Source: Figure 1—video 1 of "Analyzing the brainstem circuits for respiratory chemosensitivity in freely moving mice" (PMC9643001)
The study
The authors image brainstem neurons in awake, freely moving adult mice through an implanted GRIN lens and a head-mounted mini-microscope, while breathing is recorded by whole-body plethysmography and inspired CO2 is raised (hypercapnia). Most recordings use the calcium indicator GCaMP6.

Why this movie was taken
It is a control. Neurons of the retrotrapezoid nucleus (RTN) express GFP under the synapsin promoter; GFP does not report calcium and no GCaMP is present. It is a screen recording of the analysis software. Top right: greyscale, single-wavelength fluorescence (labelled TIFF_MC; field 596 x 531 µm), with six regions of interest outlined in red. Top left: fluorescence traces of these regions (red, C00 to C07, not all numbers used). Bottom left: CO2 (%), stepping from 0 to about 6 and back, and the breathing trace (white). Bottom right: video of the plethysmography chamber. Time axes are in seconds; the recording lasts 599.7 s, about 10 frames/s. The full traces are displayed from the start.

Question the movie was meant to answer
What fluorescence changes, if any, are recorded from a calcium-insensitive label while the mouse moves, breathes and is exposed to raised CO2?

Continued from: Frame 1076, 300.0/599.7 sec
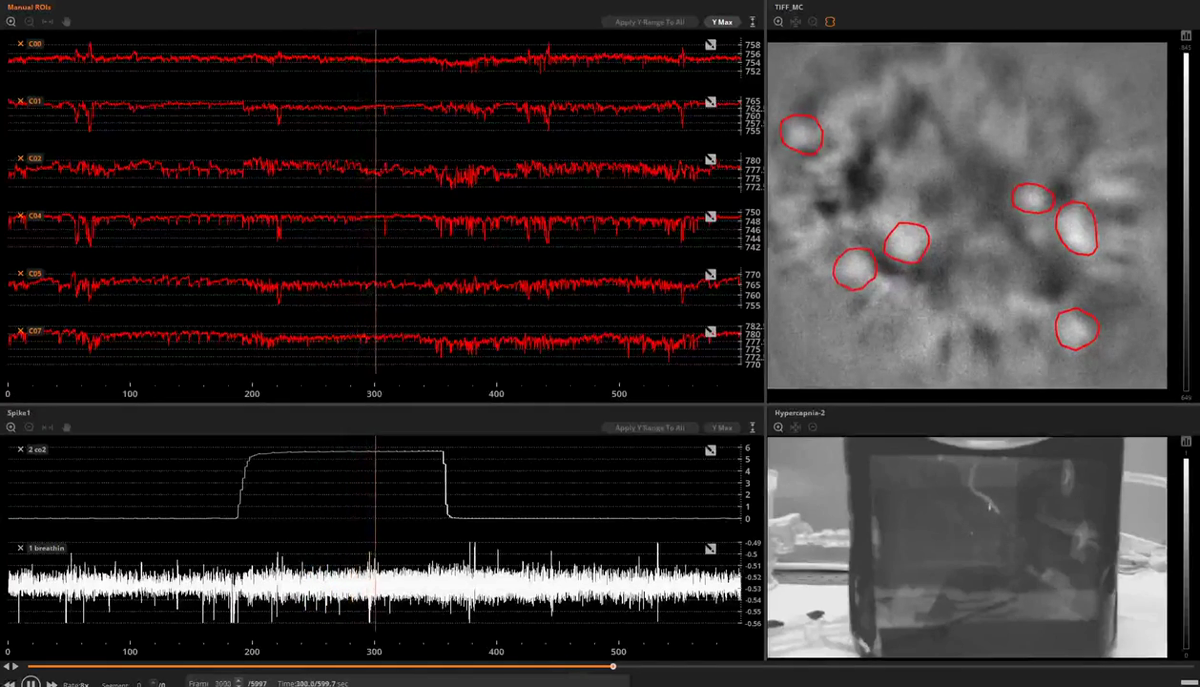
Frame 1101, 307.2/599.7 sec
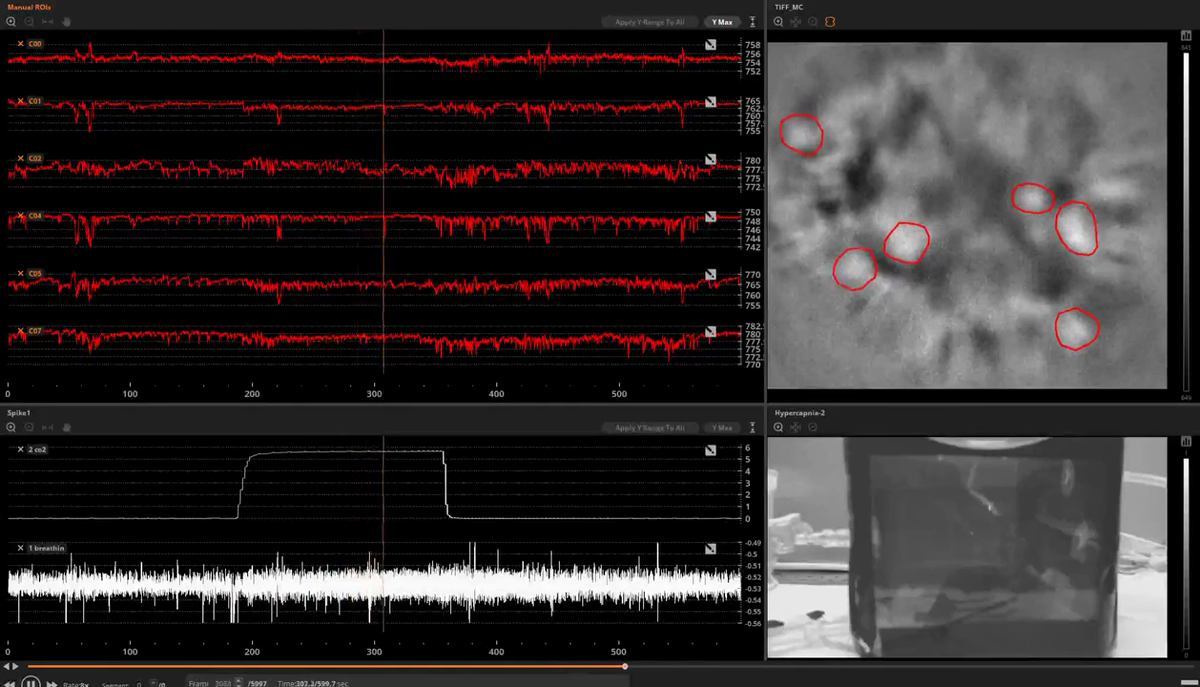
The labelled brainstem cells stay essentially still over these 7 s, while the mouse continues to breathe about 5.6% CO2. All six profiles fill their outlines, and the dark patches beside them and at the field's lower edge keep their arrangement, with only slight changes in texture. The breathing band remains wider than before the gas step, so the stronger ventilation continues without dragging the cells out of place.

The mouse stays low on the floor and the head cable stays nearly where it was. Quiet tissue in a quiet animal fits head or body movement as the trigger of the large slips, though so short a pause is weak support.

C04 shows a narrow downward spike at about 308 s, at or just after the cursor, with a smaller dip in C01 and no rise in C00. The cells have not visibly slipped by 307.2 s, so its cause is unresolved; because GFP does not report calcium, it cannot be read as a fall in firing.

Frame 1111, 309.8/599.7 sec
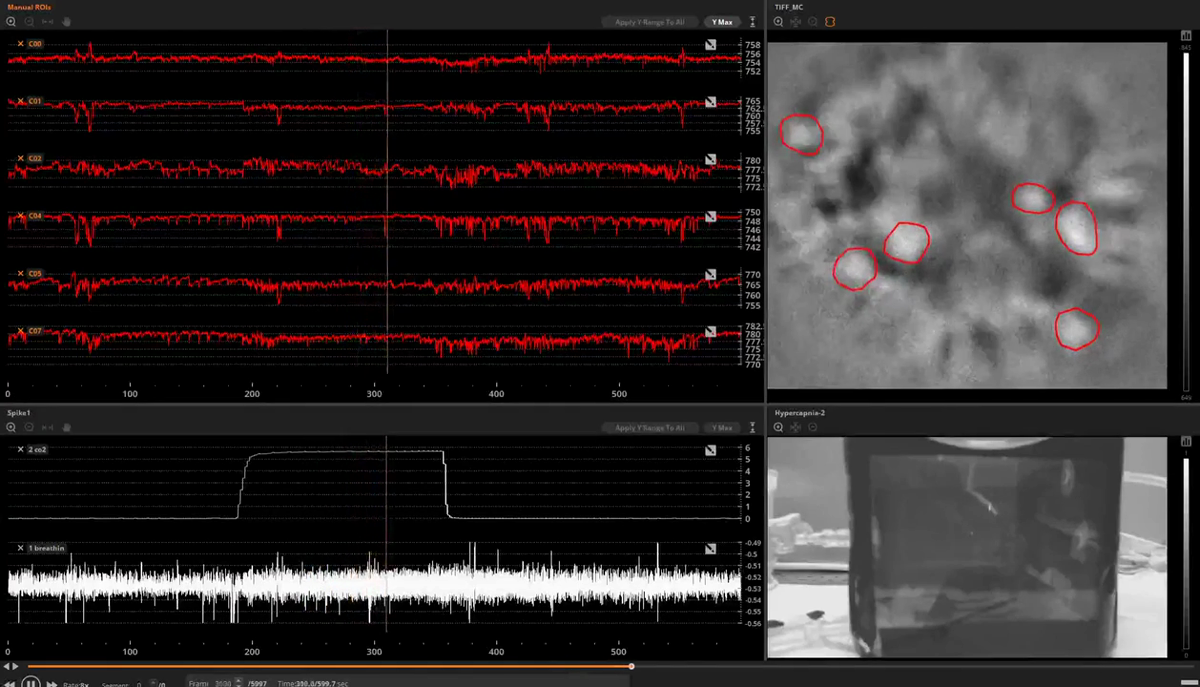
The brainstem tissue makes a brief, small slip under the lens and largely returns within 2.6 s, with inspired CO2 steady near 5.6%. Shadow enters the lower part of the outermost outline, the isolated dark patch beside it changes shape, and the patches at the field's lower edge blur and rearrange. By 309.8 s that cell mostly refills its outline and the patches regain nearly their earlier form, while the cells on the opposite side stay in register throughout.

This explains C04's narrow downward spike, left unresolved at 307.2 s: C04 is the outermost cell, and it loses brightness as the shadow crosses it. C01 dips less and C02 rises slightly in the same moment, so the slip repeats the larger ones in miniature, at roughly a third of their size. C04 probably dips most because a dark structure lies right beside it.

CO2 and the breathing band do not change, so neither a pH shift nor a new ventilatory response is needed. The mouse stays low and the cable barely moves, so a small slip needs no rearing; a slight head movement, sniff or swallow are possible triggers. In GCaMP data, this spike could pass for momentary inhibition.

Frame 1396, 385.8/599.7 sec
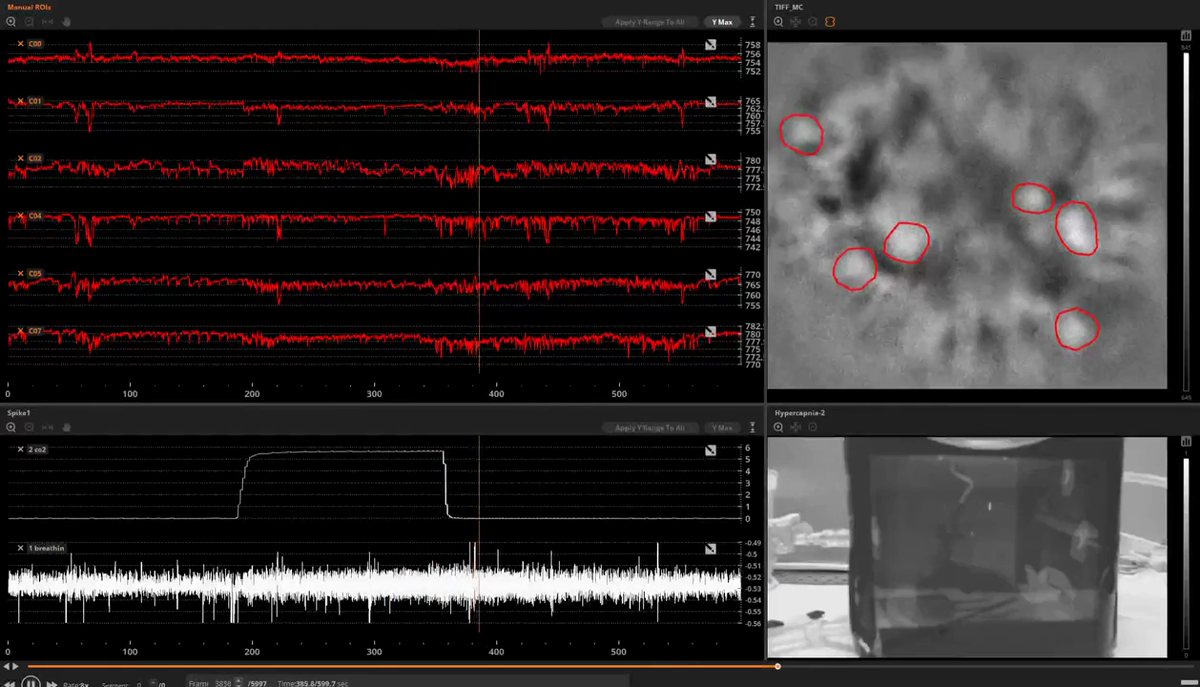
The mouse has returned to CO2-free gas, and the GFP signals become less stable from shortly before the change, probably because the animal has moved and its brainstem is under changed mechanical load. Inspired CO2 falls from about 5.6% to 0% within a few seconds near 357 s. The breathing band had already widened further from about 340 s and is still at its widest near 385.8 s, so movement or arousal probably adds to any slow clearance of CO2.

C07 drops from about 338 s and C02 sags from about 350 s, C04 shows repeated narrow dips, and C00 drifts slightly down. The labelled cells remain in their outlines, so small displacement or defocus is likely. The mouse's body and head cable take up a new position between about 334 and 359 s, so the change begins before CO2 falls.

Removing CO2 should reverse acidification, brightening GFP slightly if it matters; these signals fall instead. Reversal of a local vascular response is less easily dismissed, because other work reports that vessels of the RTN surface constrict in CO2 (PMC7521922), but C07's fall precedes CO2 removal by nearly 20 s. In GCaMP data, C02 and C07 could pass for CO2-activated neurons switching off.

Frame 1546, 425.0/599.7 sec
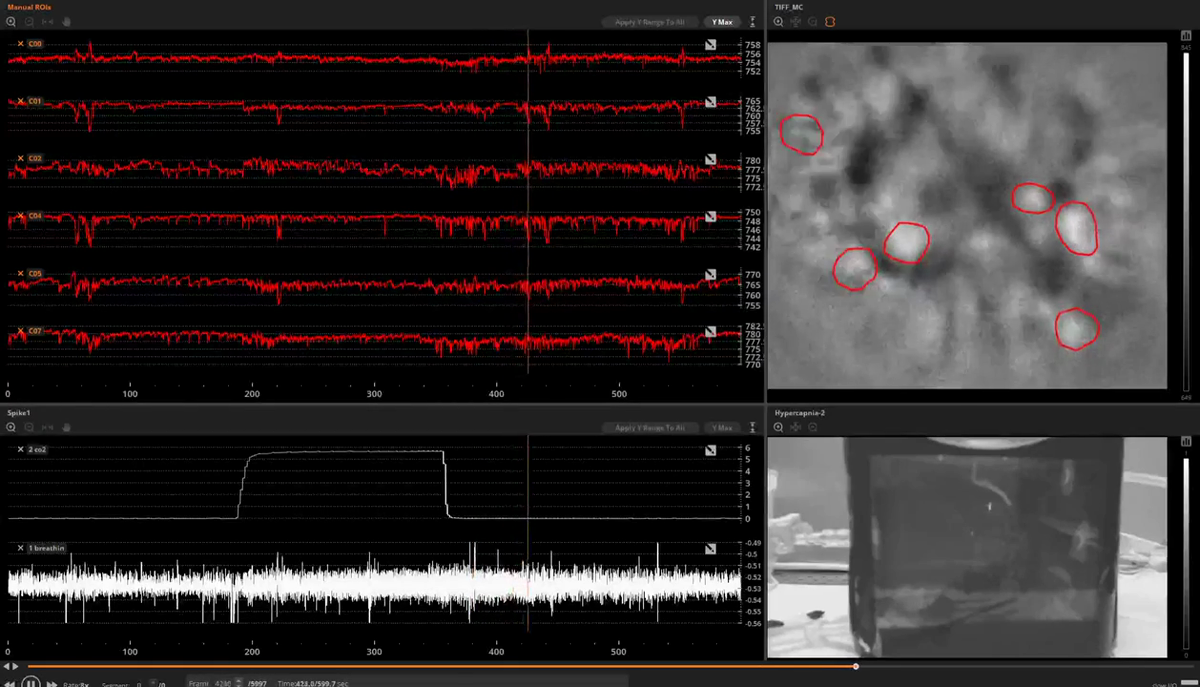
The brainstem tissue slips partly and then strongly under the lens in the minute after inspired CO2 returned to 0%. The first slip, near 390 s, lasts a second or two: shadow crosses the outermost outline and C01 and C04 dip as the mouse and its cable turn. The labelled cells then hold their places. Within the last few seconds before 425 s, darker tissue replaces much of the bright profile in the outermost outline, the isolated dark patch nearby fades, and the patches at the field's lower edge wash out. Cells on the opposite side stay nearly in register.

C01, C04 and C05 dip around the cursor. This is the same pattern seen at 55-67 s before CO2 and at 222 s during it, so the slip depends on neither the presence nor the removal of CO2. The mouse stays low on the floor here, so rearing is not required; a smaller head movement remains possible.

C02 stays low until about 417 s, then climbs as the tissue begins to move out of its first position, and C07 partly recovers, with CO2 still at 0%. That recovery weakens any reading of their fall as loss of CO2 drive or pH change, and fits a change in tissue position or focus.

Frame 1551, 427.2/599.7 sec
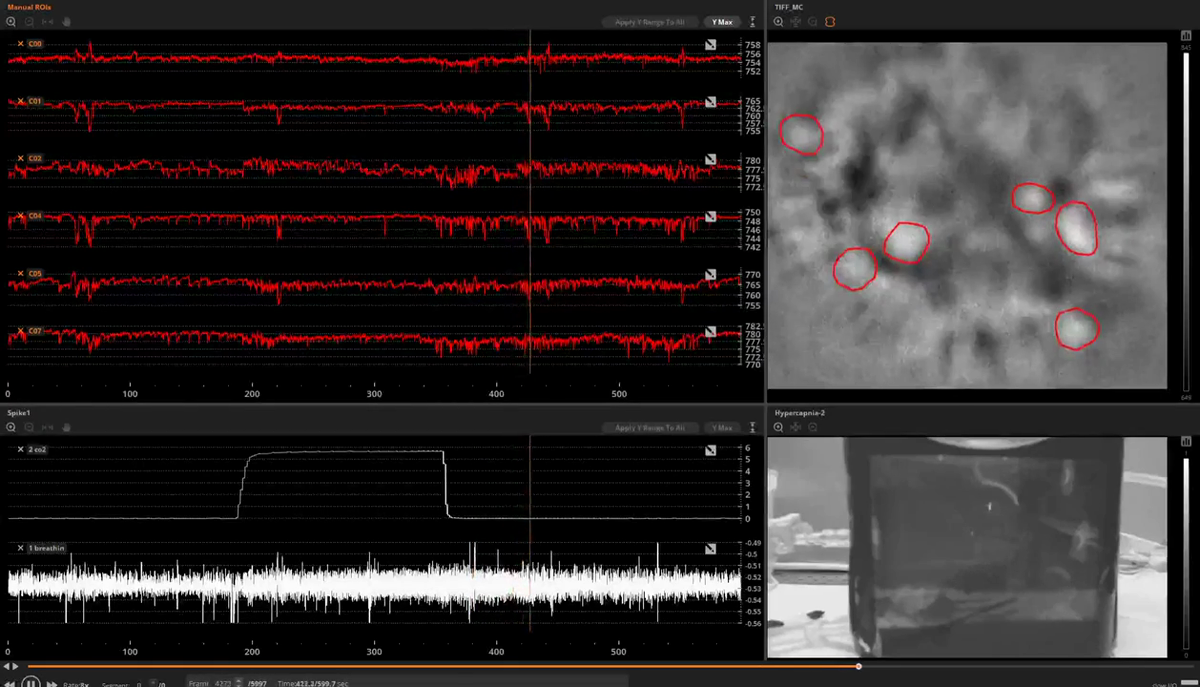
The brainstem tissue springs back under the lens within about 2 s, with inspired CO2 steady at 0%. The return is not uniform. First the isolated dark patch on the side that slipped sharpens again, while darker tissue still sits in the outermost outline. Then the labelled profile refills that outline and the patches at the field's lower edge reappear. The brightest cells stay nearly in register throughout, so the medulla probably recoils in stages, or different depths come back into focus at slightly different moments.

The GFP was therefore displaced or defocused, not lost, as at 71 and 225 s. The same recovery has now followed slips before, during and after raised CO2, which makes it a mechanical property of the preparation rather than a chemosensory one. The head cable changes only slightly, so a small head movement is a plausible release but is not shown. C01 and C04 dip again near 440 s in the full traces, so the brainstem has probably not settled into a stable position.

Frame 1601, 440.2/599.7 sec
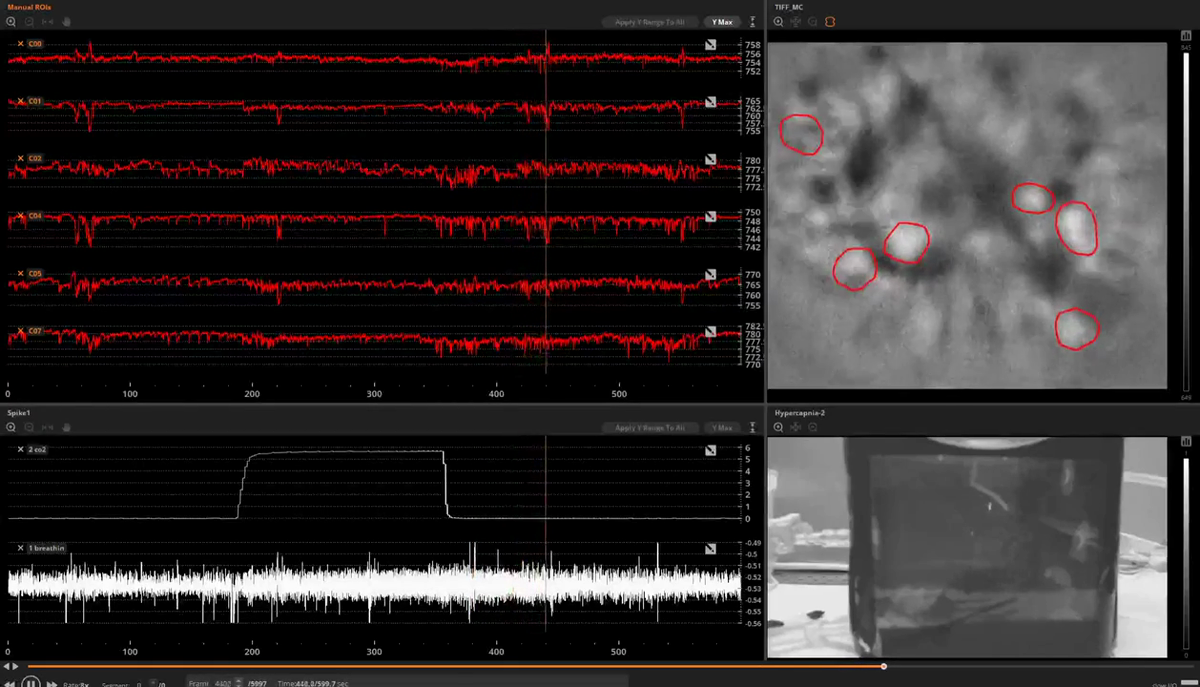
The brainstem tissue slips strongly under the lens for the second time in about 15 s, more than 80 s after inspired CO2 returned to 0%. After the recoil at 427 s the labelled cells hold their places for roughly 10 s, with the dark patches sharp. Within the last 2 s or so, darker tissue replaces the bright profile in the outermost outline, the isolated dark patch on that side is displaced and reshaped, and the patches at the field's lower edge give way to faint streaks. Cells on the opposite side stay nearly in register.

C01 and C04 dip around the cursor while C00 rises sharply, the same signs as near 67 s. C04 is the displaced outermost cell, whereas C00 and C01 both lie on the side that stays in register and still change in opposite directions. The slip therefore probably improves one cell's focus while costing another's.

The mouse stays low on the floor and the cable hardly moves as the slip develops, unlike the rears near 67 and 222 s. Gross movement is thus not needed; a small head or neck movement, or a swallow, remains possible. In GCaMP data, this could pass for simultaneous activation and inhibition of neighbouring neurons.

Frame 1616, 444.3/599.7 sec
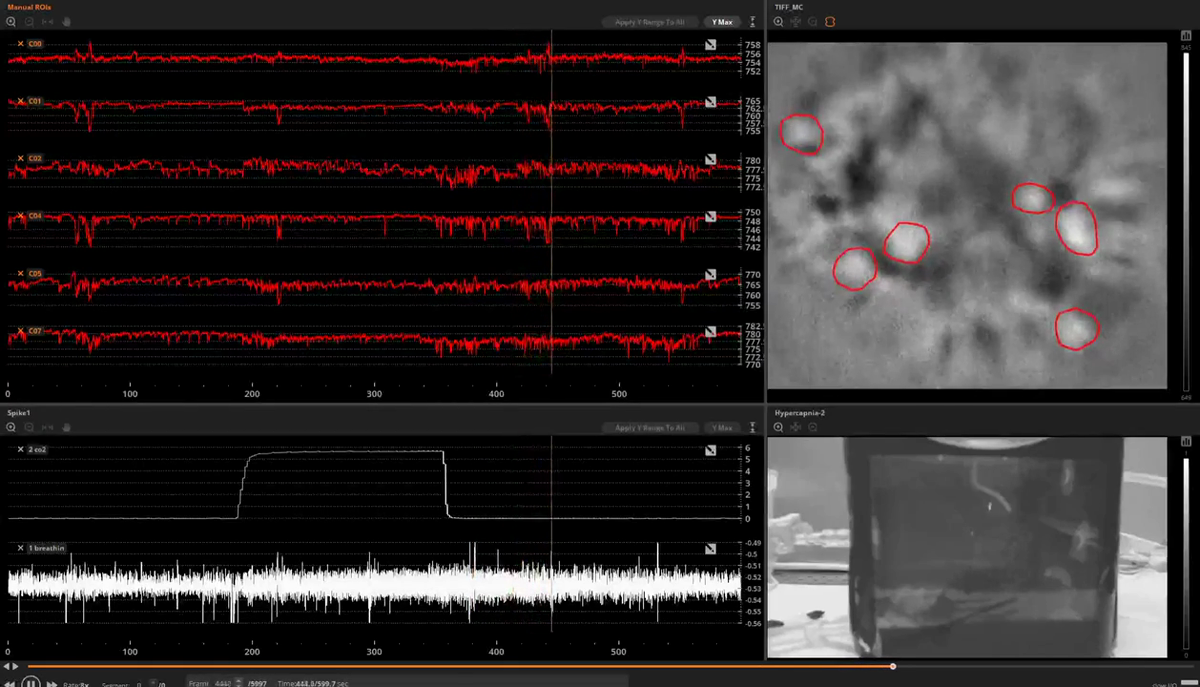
The brainstem tissue springs back under the lens within about 4 s, with inspired CO2 steady at 0%. The slip persists at first. Then, over about 2 s, the isolated dark patch on that side re-forms and the labelled profile returns to the outermost outline, leaving a dark lower rim. The patches at the field's lower edge sharpen more slowly over the following seconds. Cells on the opposite side stay nearly in register.

C01 and C04 return close to baseline at the cursor as C00's rise collapses, so both signs of change end together, as expected if one displacement caused both. The fast step followed by slower settling fits viscoelastic recoil of soft medulla, though gradual refocusing could look the same.

The mouse stays low and its head cable hardly moves as the tissue returns, so what released the strain is not shown. A brief breathing deflection lies near the cursor, apparently after the main recoil, so it is probably not the trigger. In GCaMP data, this could pass for paired activation and inhibition ending together.

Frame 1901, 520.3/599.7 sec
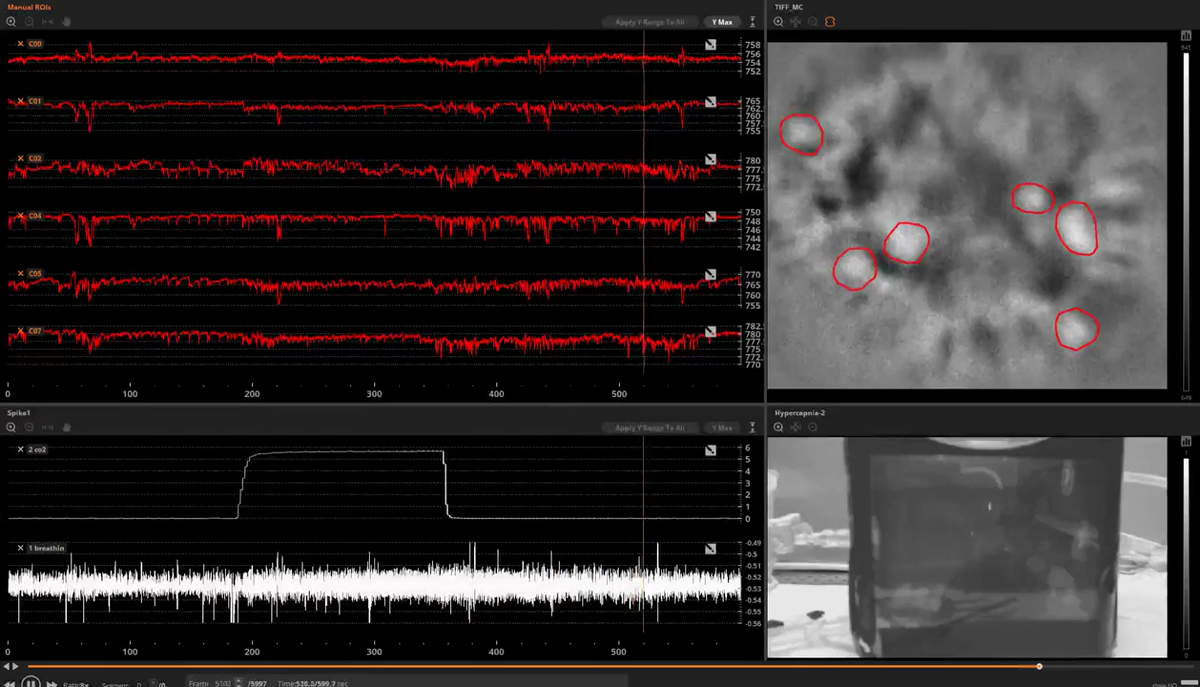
The labelled brainstem cells mostly keep their places for this 76 s, with inspired CO2 at 0%, but the tissue makes two partial slips. Near 485 s and again near 507 s on the clock, shadow enters the outermost outline, the dark patch beside it changes shape, and the patches at the field's lower edge fade, each for a second or two. Neither reaches the size of the slip at 440 s.

C04's two deepest narrow dips in this interval, at about 480 and 498 s, are these slips: the displayed tissue has begun to run behind the clock, by about 5 s and then 9 s. C04 is the outermost cell, so its dips follow from the shadow that crosses it. C00 and C01 show no large paired change, and C02, C05 and C07 fluctuate slightly.

The mouse moves about and once stands tall against the chamber wall without a strong slip, so rearing alone is not enough; a particular head posture or force is probably needed. C04's dips come two minutes after CO2 removal, so acute gas switching cannot explain them. In GCaMP data, they could pass for repeated brief inhibition. Levels near the starting values again argue against appreciable bleaching.

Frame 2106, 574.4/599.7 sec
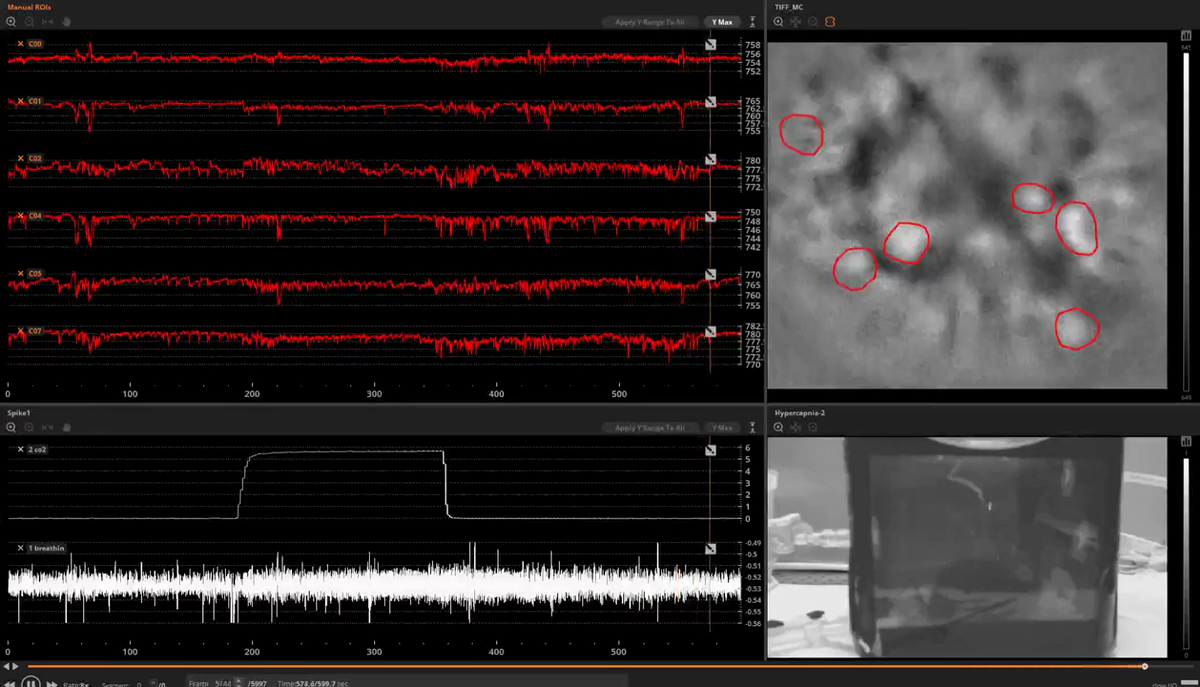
The brainstem tissue slips strongly under the lens again, in CO2-free gas about 200 s after the challenge ended. Darker tissue replaces most of the bright profile in the outermost outline, the dark patch beside it changes shape, and the patches at the field's lower edge fade into faint streaks. Cells on the opposite side stay nearly in register. In the seconds before, the tissue sits in its milder shifted position, with only a dark rim in that outline.

This slip is the event recorded in the traces near 552 s, because the displayed tissue now runs about 22 s behind the clock. There C01, C04 and C05 dip by roughly 1% as C00 rises, the same mixed signature as at 67, 222 and 440 s. The outermost cell is C04, so displacement accounts for its dip, while C01 dims in place.

The mouse lies low in the chamber and the cable changes little, so no rear accompanies this slip; how closely the chamber view keeps pace with the tissue is uncertain. A large breathing deflection near 531 s comes well before the recorded dips and is probably not the trigger. In GCaMP data, the event could pass for coordinated activation and inhibition.

